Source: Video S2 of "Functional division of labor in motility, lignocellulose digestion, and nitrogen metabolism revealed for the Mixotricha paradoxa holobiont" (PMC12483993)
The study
The authors sequence the transcriptome of M. paradoxa, a large single-celled parabasalid (about 300-500 µm long) from the hindgut of the termite Mastotermes darwiniensis, and the genomes of three of its bacterial symbionts. Two live on the cell surface (a spirochete and a rod-shaped bacterium) and one lives inside the cell. The host also has four flagella of its own and takes in wood particles.

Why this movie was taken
It is a close view of the surface of an M. paradoxa cell, which carries attached spirochetes over most of its area. Differential interference contrast microscopy (Leica AM6000), a single panel. No stain or fluorescent marker is described, so colours are not reporters. Only part of one cell is in view; which end of the cell this is, is not stated. Scale bar 25 µm. No clock is printed and the frame interval is not given; 106 frames.

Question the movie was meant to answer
What do the spirochetes attached to the cell surface do over time?

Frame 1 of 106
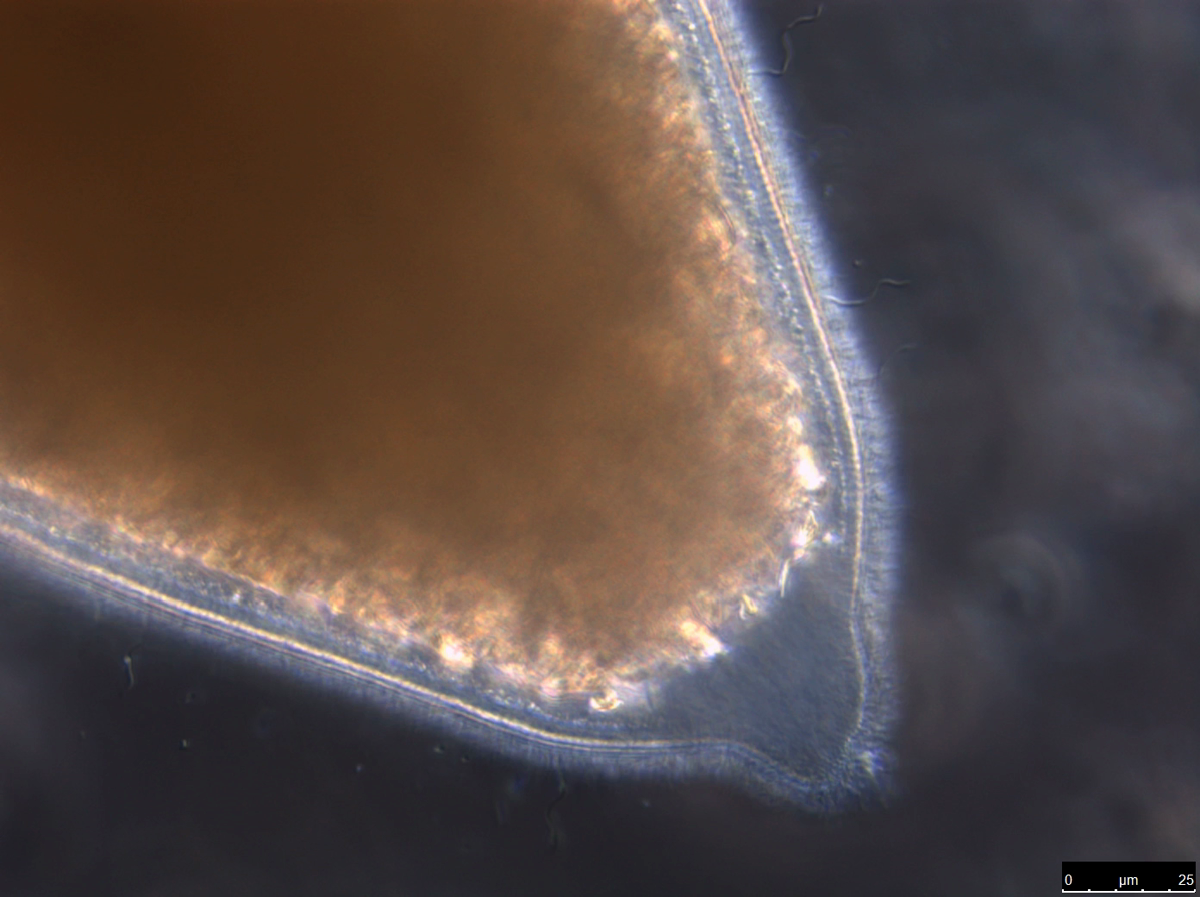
The surface of *Mixotricha paradoxa* is a joint structure: the host supplies a firm cortex, and spirochetes attach to it by one end, leaving their bodies free in the gut fluid. Earlier microscopy described them anchored at regularly spaced brackets of the host cortex, accompanied by rod-shaped bacteria. It credited the spirochetes' coordinated undulation with driving the cell forward, while the four host flagella mainly steer. Spirochetes move by turning flagella enclosed in the periplasm, which rolls or undulates the whole body (PMC7225975). In other systems, fluid coupling alone can bring neighbouring oscillators into step (PMC4528573), so the coat could form waves without any signal from the host. The movie tests whether the attached spirochetes move, and whether they do so singly or as waves.

Here the coat is dense and continuous along both flanks and around the pointed end, with fine filaments standing roughly 7 µm out from the sharply contoured cortex. A few wavy cells, about 20 µm long, reach well beyond the fringe; they are probably larger spirochetes, and the two on one flank can be followed into the coat. The surface rods are not resolved. Inside, the dark, packed cytoplasm probably holds ingested wood, with bright slivers at its margin, while clear cytoplasm fills the tip. No host flagella are evident, but in the paper's companion movie a swimming cell leads with its narrow end, so this coated tip is probably anterior. One frame cannot show whether the coat is beating.

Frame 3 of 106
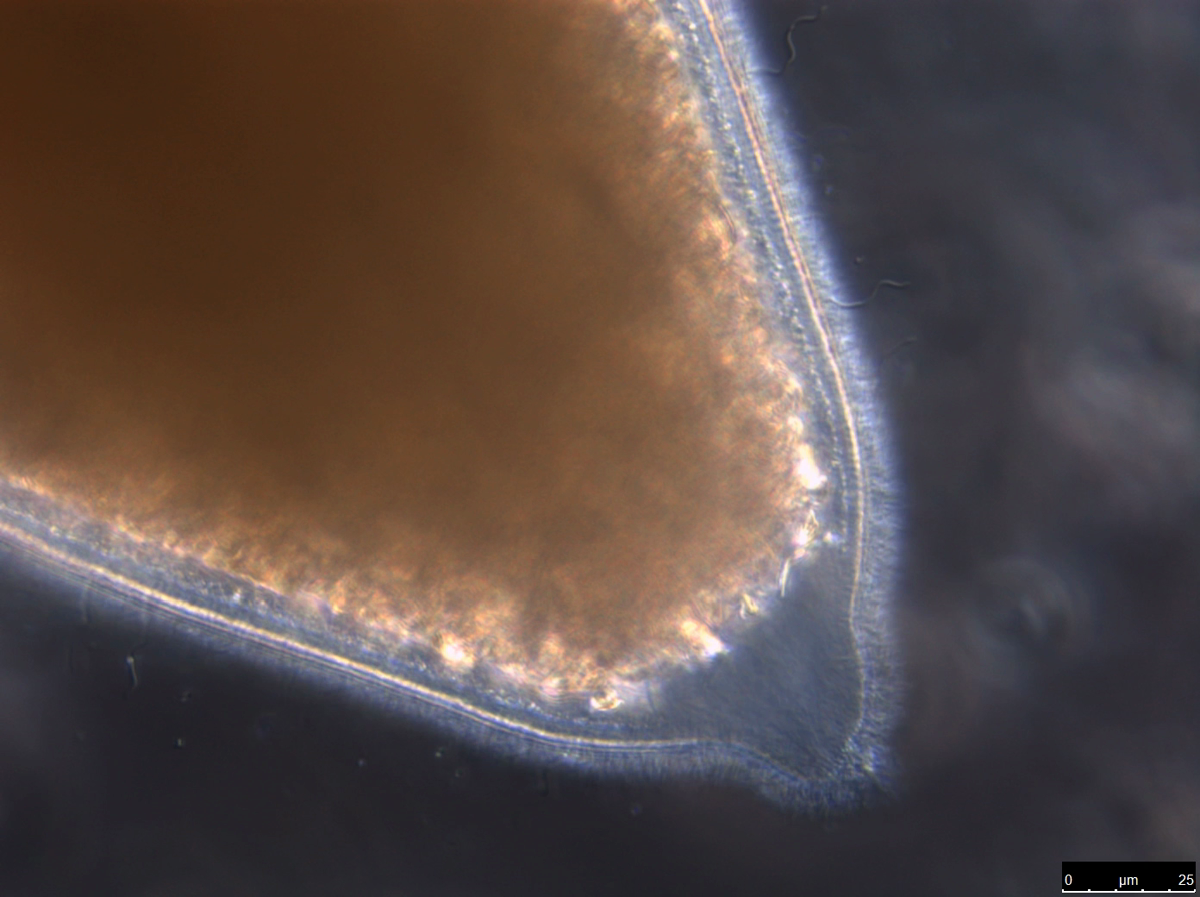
The spirochete coat is already moving on a host cell that holds still. The cortex keeps the same contour and the bright slivers inside stay in place, so the change in the fringe is not the whole cell moving. Along the flank with the long cells, the fine light and dark pattern of the coat does more than flicker: from one frame to the next it tends to step away from the tip. That is what a wave of bending passing through anchored spirochetes would look like, though two steps are weak evidence and, with the frame interval unknown, beating could be faster than the sampling.

The two long, wavy cells on this flank keep nearly the same bends, and both can be followed into the coat, which supports attachment over chance contact. On the opposite flank, a wavy cell near the tip fades within these frames while the coat beside it stays sharp, so its free end is probably swinging out of focus. Small particles beyond the coat shift slightly; drift or swimming microbes would look the same as weak spirochete-driven flow.

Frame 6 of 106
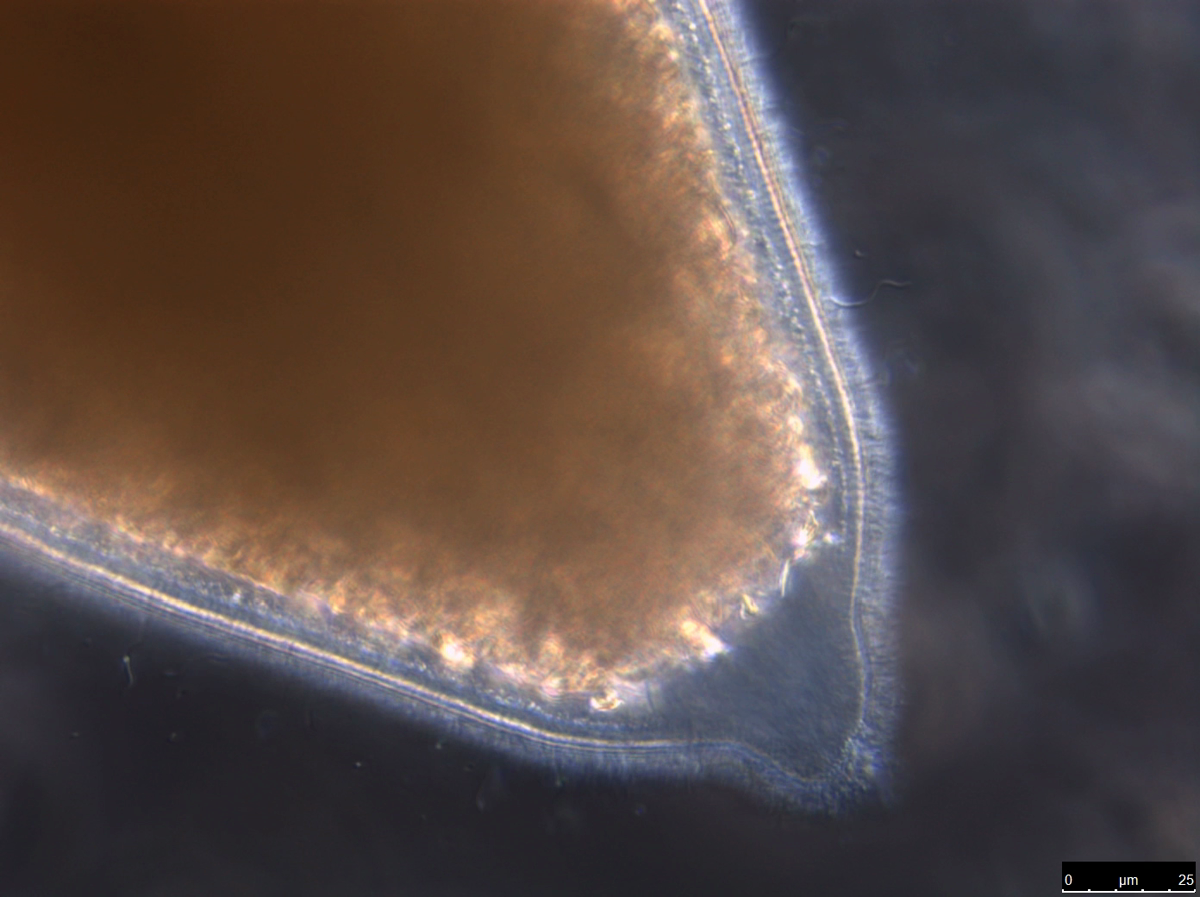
Waves of bending are passing through the short spirochetes on a fixed host surface. Along the flank above the tip, the light and dark streaks of the fringe step away from the tip in each frame, while the cortex and the slivers just inside it stay put. The pattern is patchy and single cells cannot be followed, but a consistent direction means that neighbours bend one after another. Spirochetes held at the base and driven by their own periplasmic flagella, coupled through the fluid between them, would do this; random swaying would not.

The long cells now differ. The one nearer the tip keeps its bends and its contact with the coat. The one farther up is clear until the last frame, when its free part fades almost from view, most likely by swinging out of focus. Just tipward of the still one, a thin filament changes its curve beside a blurred object, suggesting another motile spirochete.

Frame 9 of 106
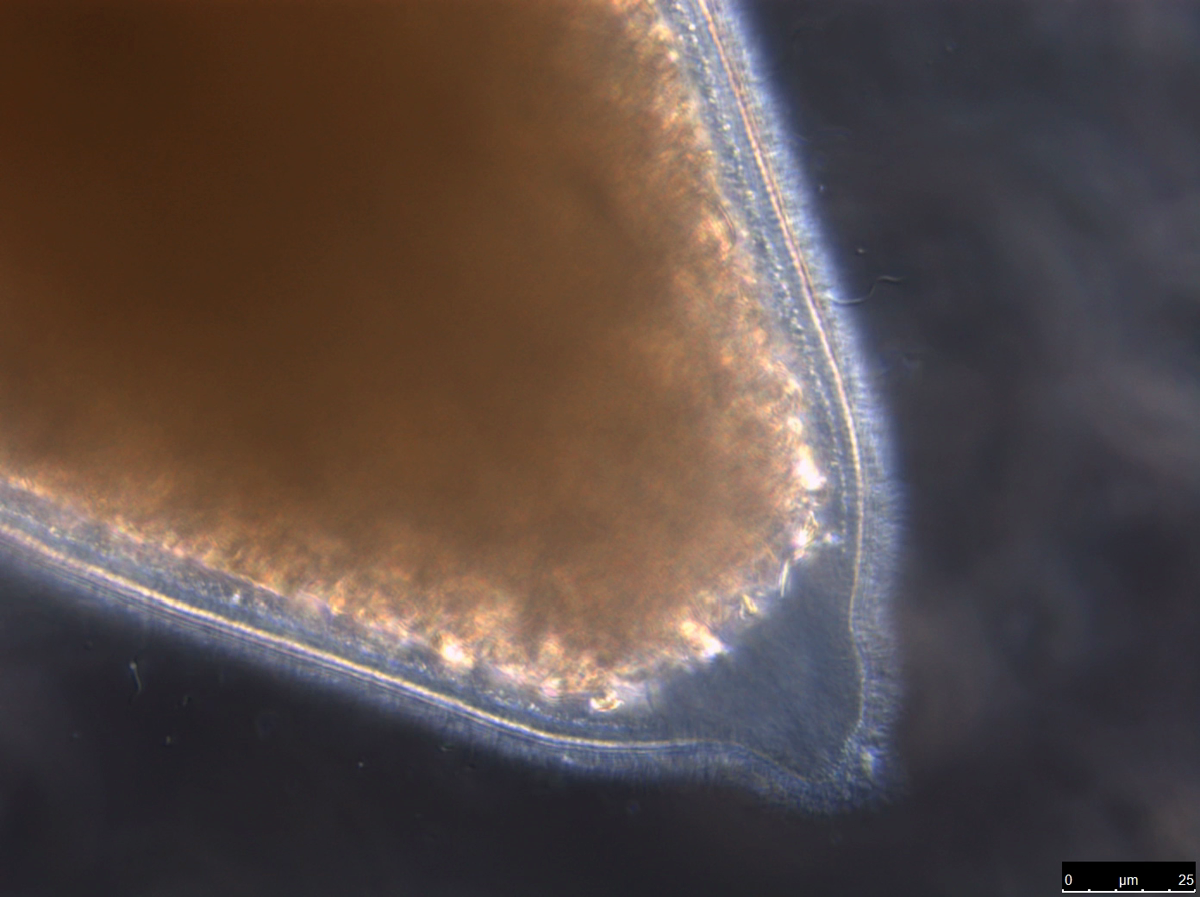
The short spirochetes keep passing waves away from the tip while the host stays where it is. In the coat on the flank with the long cells, the bending pattern continues to shift in that one direction over a cortex that holds its contour. The tuft at the tip also rearranges: a thicker strand briefly projects outward and is then lost among its neighbours.

The long cell farther from the tip is the most active one in view. After fading, its free part reappears for two frames stretched straight out into the fluid, with its bend reversed from the earlier step, then fades again. A body swinging about a fixed base through the focal plane would do this. The nearer long cell keeps its bends and contact point, so two cells only about 45 µm apart behave differently; a shared current sweeping both is therefore unlikely. Just tipward, the thin filament again leans out from the coat, next to the blurred object, and is probably tethered. The host's lack of displacement could reflect confinement in the preparation.

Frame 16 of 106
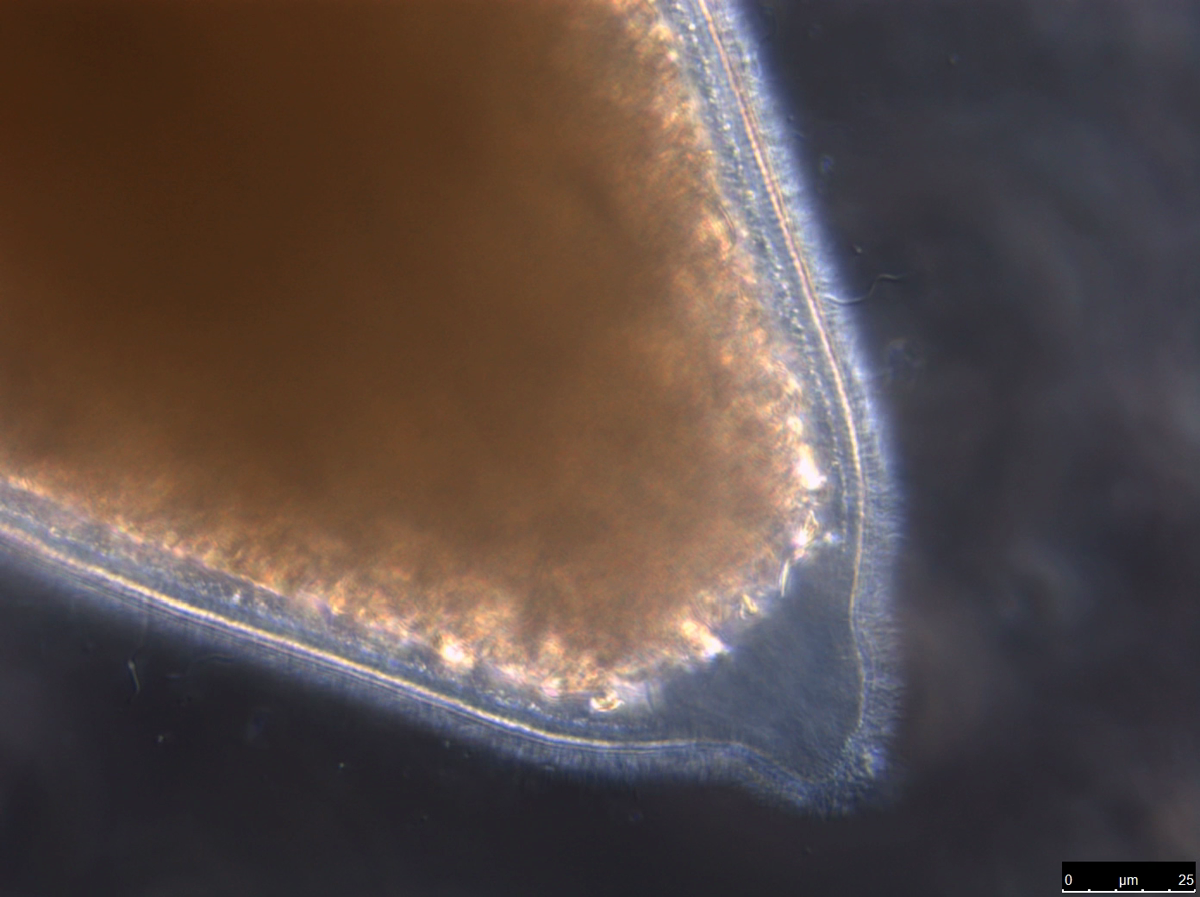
The coat keeps sending waves of bending away from the tip above an unmoving cortex. On the flank with the long cells the direction does not falter, and on the opposite flank the same bias is present but weaker. The two flanks run in mirror image, away from the same end, so drift of the whole picture cannot explain it.

The long cell farthest from the tip has left the focal plane: only a faint trace remains and then nothing, while the cortex beside it stays sharp. The nearer long cell keeps its contact point and overall curve, but its outer part blurs for a few frames and returns, probably by tilting slightly. Just tipward, the thin filament and the blurred object beside it merge into a tangle with a bright spot. The filament appears tethered beside the same stretch of coat, while the spot may be part of it or a separate particle; a free swimmer would probably have left. On the opposite flank, one long cell is steady, its outer part joined to the fringe by a thin segment. The host still does not advance.

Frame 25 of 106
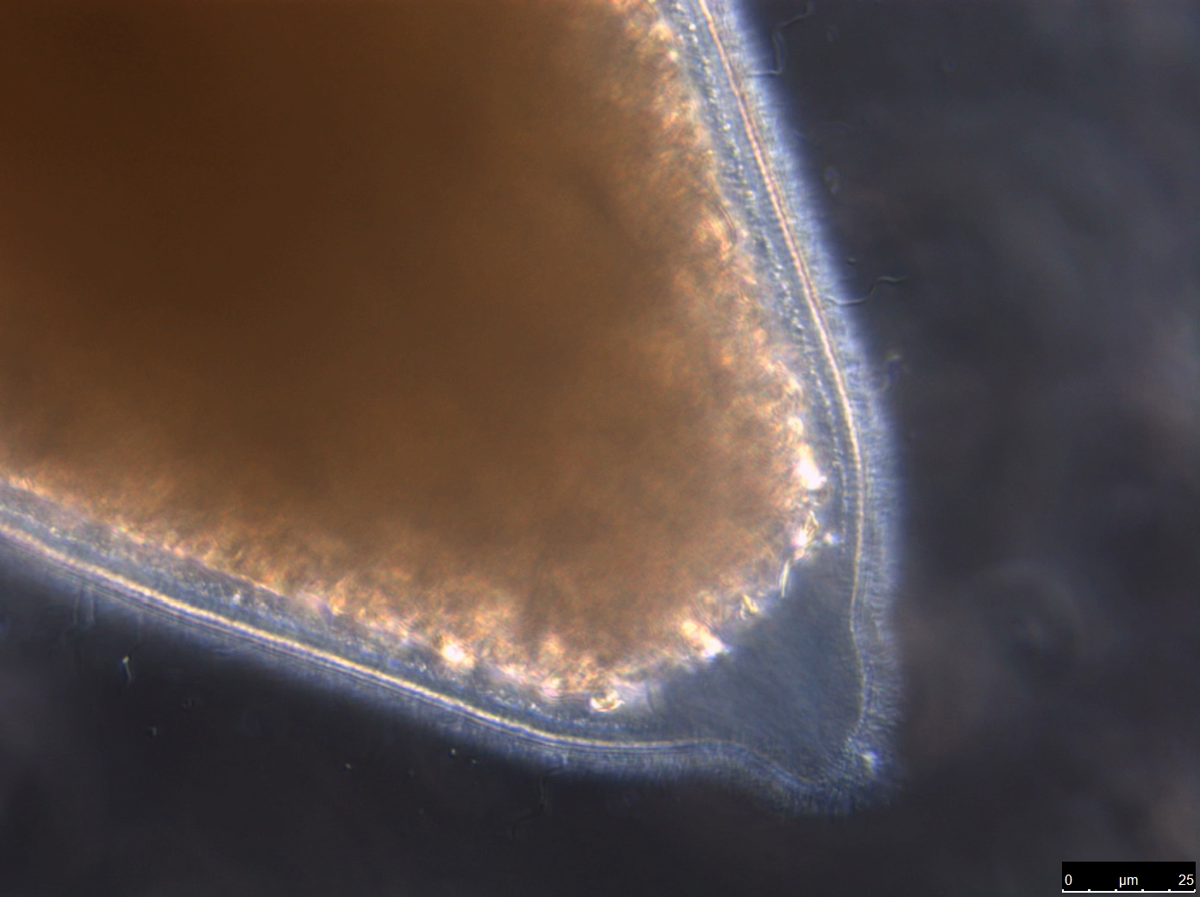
The long cell farthest from the tip comes back into focus at its old site, and in a telling order. It first shows as a smooth curve lying close to the coat and hooked away from the tip; then a short segment appears running straight out of the coat, and the free part opens outward into a stepped body. Return to the same base after complete loss favours a body turning about a fixed anchor over detachment and a newcomer.

On the opposite flank near the tip, another long cell behaves the same way but faster: its base stays at the fringe while its free part sharpens, fades and sharpens again within a few frames. The nearer long cell on the first flank keeps its contact and main curve. Tipward of it, the small tangle shrinks to a compact spot, nearly vanishes, then returns beside the same stretch of coat.

The short cells still pass waves away from the tip above a fixed cortex. Small particles beside them drift only slightly, giving no sign of a strong, sustained current.

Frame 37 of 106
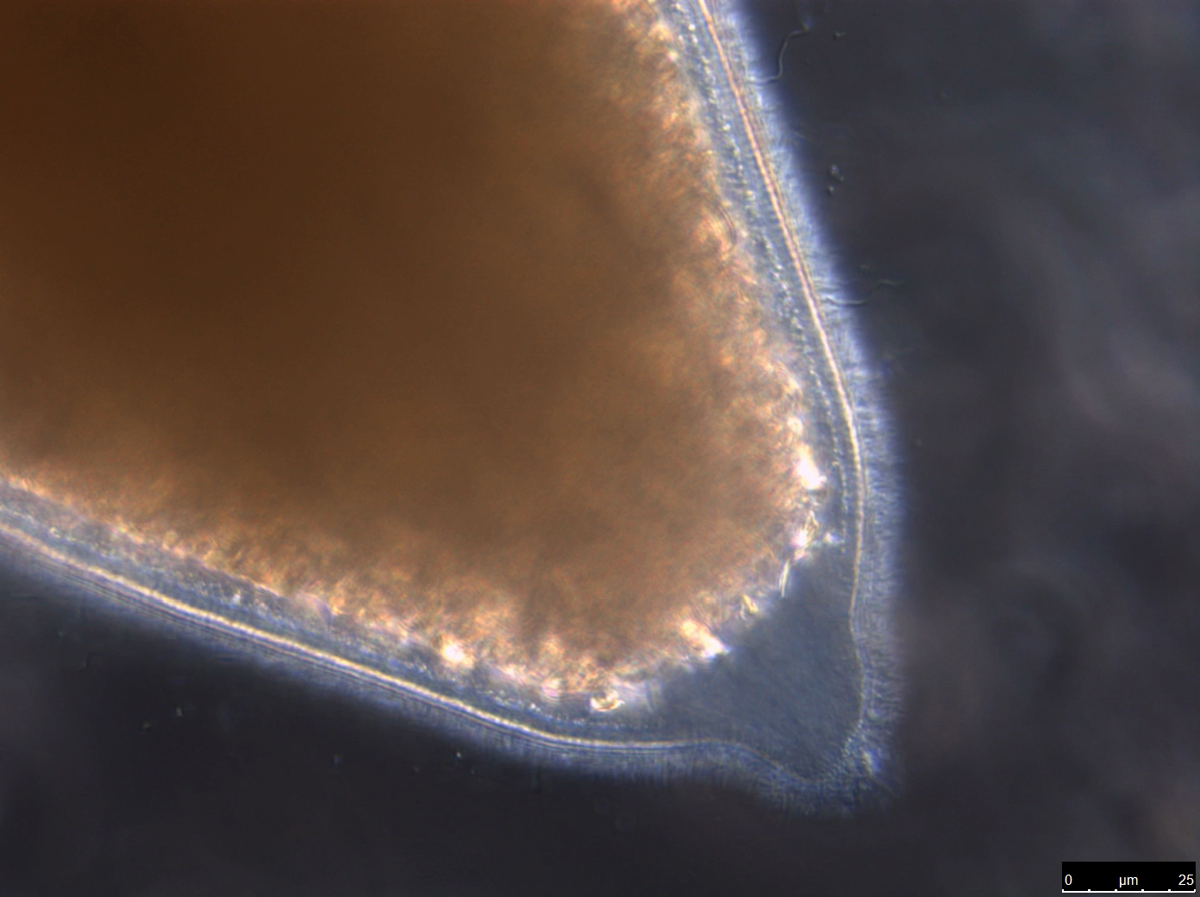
The long cell farthest from the tip goes through its swing again. Its stepped body opens outward, the basal segment dims, the whole cell leaves focus for several frames, and then it returns lying along the coat, hooked away from the tip, and rises into a smooth hook from the same stretch of surface. Coming back twice by the same route is hard to explain by a passing swimmer and fits a wavy body turning about its anchor.

The other long cell keeps its contact and curve while its outer part ends fainter, probably tilted out of focus. Tipward of it, the tangle resolves: a thin filament now runs out of the coat and changes its lean, while a bright spot beside it stays put, so these are probably a tethered spirochete and a separate particle. On the opposite flank, the long cell that had been steady shortens, shifts away from the tip and swings out of focus.

The short cells go on passing waves away from the tip. Small particles near both flanks change position without any shared direction, so they do not show that the coat drives flow.

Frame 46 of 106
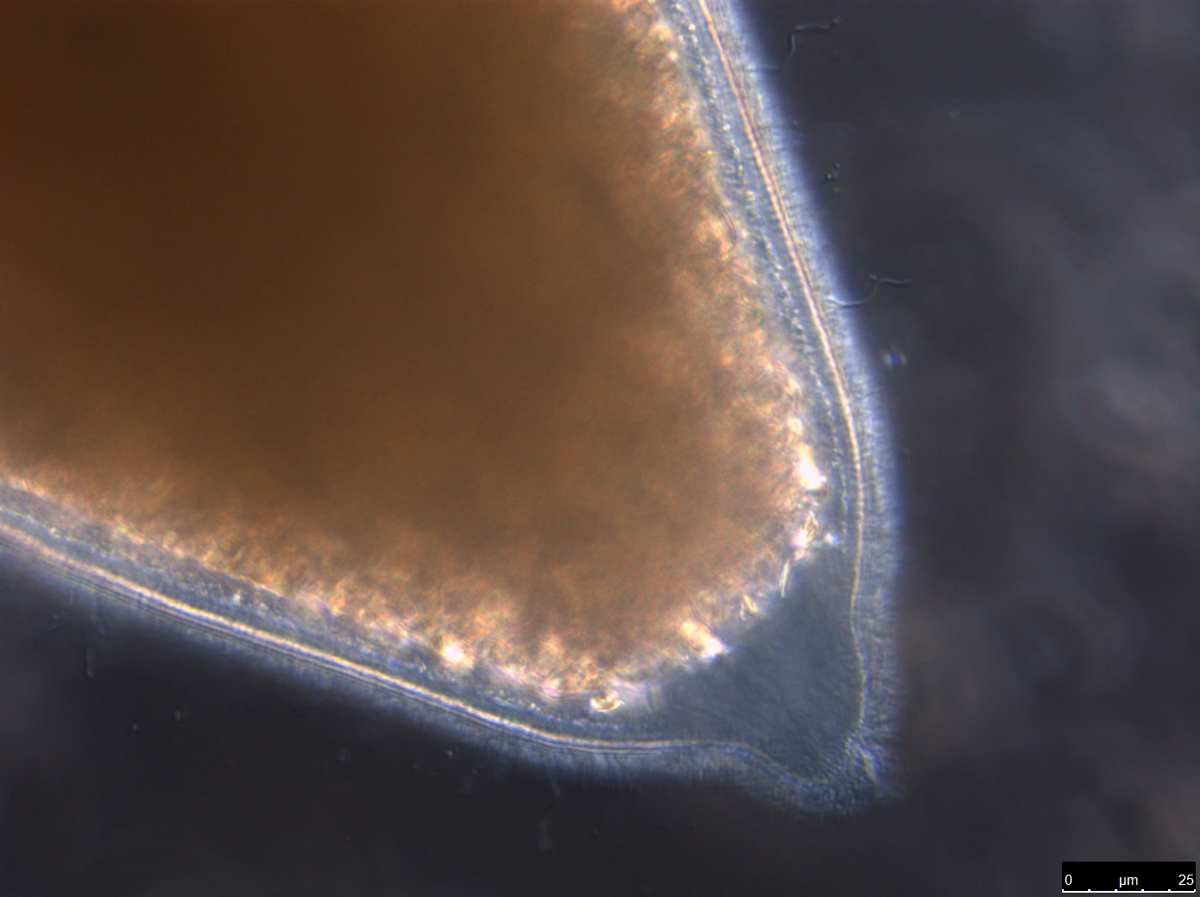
The long cells keep reshaping their free ends while holding their places, as expected of spirochetes anchored by one end. The one farthest from the tip changes from a smooth hook to a stepped body with its outer segment turned away from the flank, and its basal segment runs visibly into the coat for most of this stretch before dimming. The other keeps its basal curve, and its faded outer part is sharp again, so that end was out of focus rather than lost. A small drifting particle comes to rest against its second bend. On the opposite flank, the fast-moving long cell near the tip comes into view, fades and returns at the same base.

The small filament tipward of the first flank's long cells is lost from view, while the bright spot beside it condenses into a paired spot that holds its position, separated from the coat by a clear gap. The spot may be a particle lying near the tethered cell. The short cells still pass waves away from the tip, somewhat less strongly than before, and the host gains no ground.

